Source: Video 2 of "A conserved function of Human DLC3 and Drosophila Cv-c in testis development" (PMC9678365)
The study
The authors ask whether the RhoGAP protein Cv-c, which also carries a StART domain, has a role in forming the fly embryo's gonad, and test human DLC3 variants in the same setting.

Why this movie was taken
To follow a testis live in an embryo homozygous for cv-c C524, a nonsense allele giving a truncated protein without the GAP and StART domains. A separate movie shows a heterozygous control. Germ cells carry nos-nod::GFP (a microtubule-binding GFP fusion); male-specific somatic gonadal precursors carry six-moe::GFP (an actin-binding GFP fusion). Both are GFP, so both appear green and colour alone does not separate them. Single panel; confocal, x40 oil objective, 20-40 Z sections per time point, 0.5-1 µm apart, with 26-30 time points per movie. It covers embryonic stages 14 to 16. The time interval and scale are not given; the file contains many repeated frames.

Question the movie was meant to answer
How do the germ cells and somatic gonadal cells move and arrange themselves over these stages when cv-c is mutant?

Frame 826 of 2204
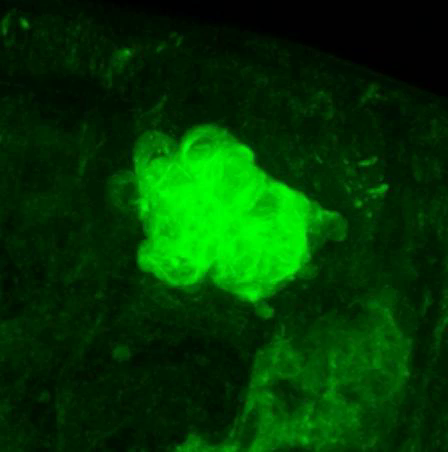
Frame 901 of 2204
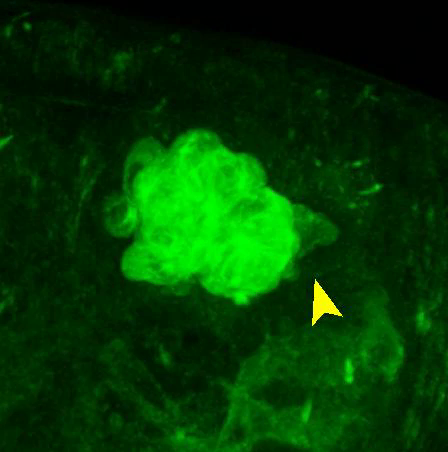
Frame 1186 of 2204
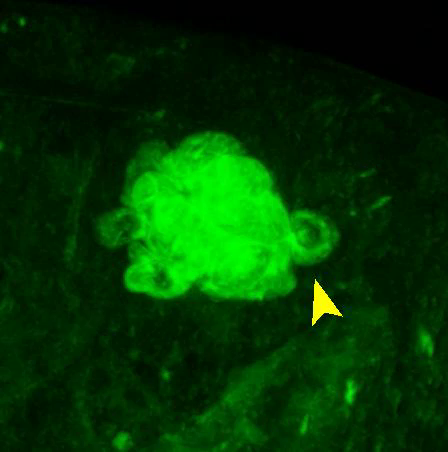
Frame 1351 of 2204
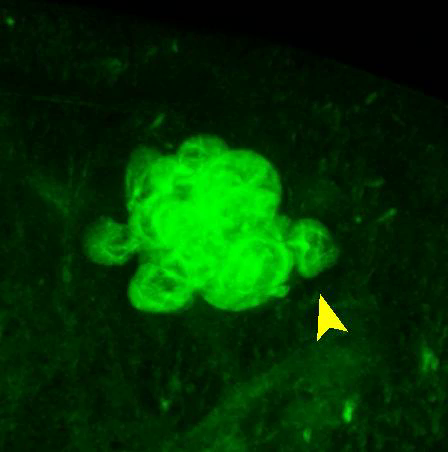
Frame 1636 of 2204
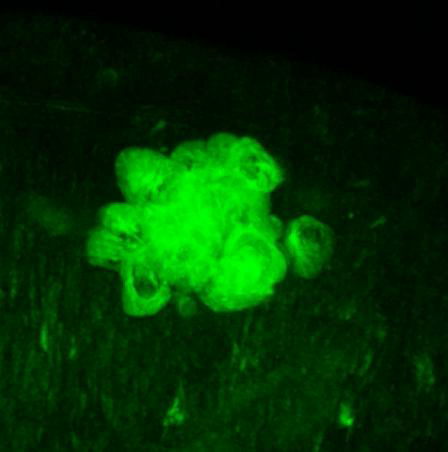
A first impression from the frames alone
One germ cell leaves the packed core through a local opening, then stays on a tether. At 939 this site has a smooth bright edge with a dim flap. At 1002 a filament-rich bulge stands there, and by 1064 a whole rounded cell with a nos-nod::GFP ring around a dark, probable nucleus lies outside. A bright neck joins it to the core and thins by 1351. My notes, from denser frames and single planes, record a bleb first and the nucleus second. Exit between recorded points followed by almost no displacement suggests release through a gap, either by expulsion from the core or by a short burst of the cell's own contractility, rather than directed migration. The movie cannot separate these.

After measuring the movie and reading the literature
Germ cell squeezes out, bulge first, nucleus second
In one mutant fly testis a single germ cell pushes out a bulge, passes its nucleus through within a few time points, then stays beside the testis on a strand; the authors marked this escape themselves but, in what I read, did not describe its steps.

What cannot be tested here comes first: the force that drives the exit, and whether a gap in the sheath exists at that moment. Both need labels or perturbations these files lack. Everything below rests on 1 cell in 1 mutant testis.

The observation holds. In Video 2 the posterior edge is smooth at frames 941-953, with only a dim flap outside. A filament-rich bulge appears by 997 and a rounded cell by 1013-1029. Video 3, selected planes of the same testis, follows this cell from inside. The nucleus sits at x 237-243 px while the edge in front goes from 293.2 +/- 3.2 to 306.2 px; the bulge leads by one time point by measurement and two by eye. The nucleus then crosses, deforming, with one 30 px step, and afterwards stays at 298-313 px. The cell is still beside the core at the end. A bright strand joins it to the core, thins, and later a gap is seen; its width could not be measured.

Sliding into focus is unlikely, since no outside germ cell is visible just before and the nucleus crosses the edge. Division is unlikely, since one nucleus is followed throughout.

The interpretation is partly supported. A local weak point fits the shrinking flap, the posterior crescent of the 1 control, and the broken pigment layer and matrix in fixed mutants. Own bleb-led contractility against expulsion stays open. For contractility: bulge first and a strand behind. Against: core area falls about 7% before the nucleus passes, as squeezing would give, although focus and flattening also move this number; and a nearby lobe protrudes without a nucleus following. Stopping after exit separates neither.

There is no independent repeat: Video 3 is the same testis. No germ cell was seen outside in the one control testis, but my shape measure could not confirm this difference.

The event is the authors' own: they mark it with an arrow and an asterisk, count blebs and matrix breaks, and show extruded cells in several genotypes. Only the order of steps, strand and arrest were not found in what I read. A similar tether is described in normal germ cells leaving their cluster. I score it low.

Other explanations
1. Expulsion by the core, or tension/adhesion sorting (about 40%). For: core area falls about 7% before exit, averaging 35.6k +/- 0.6k (frames 8-83) against 34.4k +/- 0.9k (143-218); other cells bulge around the rim; the cell stops once outside. Against or weak: the fall is in one set of selected planes, starts before any bulge, is about the size of the loss of one cell from the plane, and the area later grows to 42.6k, so it tracks focus and flattening too.
2. Directed or persistent migration (about 5%). Against: almost no net movement after exit. A motile cell held by its tail is not excluded.
3. Division, strand as midbody (about 4%). Against: one nucleus followed from inside to outside, no spindle seen. A second dark nucleus appears nearby at about 220-400, most simply a cell coming into plane.
4. Already outside and sliding into view (about 3%). Against: no outside germ cell visible in Video 2 at 941-953 and the nucleus crosses the edge in Video 3. Caveat: full projection is inferred; Video 3 uses selected planes.
5. Brightness or splice artefact (under 2%).

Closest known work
NEAREST: PMC9678365 (opened): same cell, same event, named extrusion, with blebs and matrix breaks counted in fixed testes. Left over as new: only the order of steps, the strand and the arrest, in 1 cell.
PMC7479147 (opened, passages): wild-type fly germ cells leaving their cluster at the midgut keep a contractile focus as 'the primary tether', then pull it into a trailing tail or snap it off. Same: rear tether on a departing germ cell. Differs: normal, earlier, Tre1-guided, cells move on.
PMC9473612 (opened, passages): fly germ cells move by global cortical flow; 35 of 188 extracted cells bleb. Differs: no gonad exit.
PMC13273321 (opened, search words not found; abstract opening read): germ cell migration across midgut, tuned by adhesion.
PMC3530444, PMC1885258 (not opened, abstract openings only): live imaging of gonad compaction and formation.

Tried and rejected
Automatic strand width failed. Video 3 to Video 2 template matching picked wrong times. Solidity comparison with the control was confounded by gut and crescent in Video 1; late control values at the higher threshold fell to 0.78, as low as the mutant, so it gives no support. The control judgement rests on views. My earlier statement that core area is flat across exit used the outline including the exited cell; with the cell excluded there is a fall before exit, and I lowered the own-contractility estimate. A check returned nothing and was rerun.

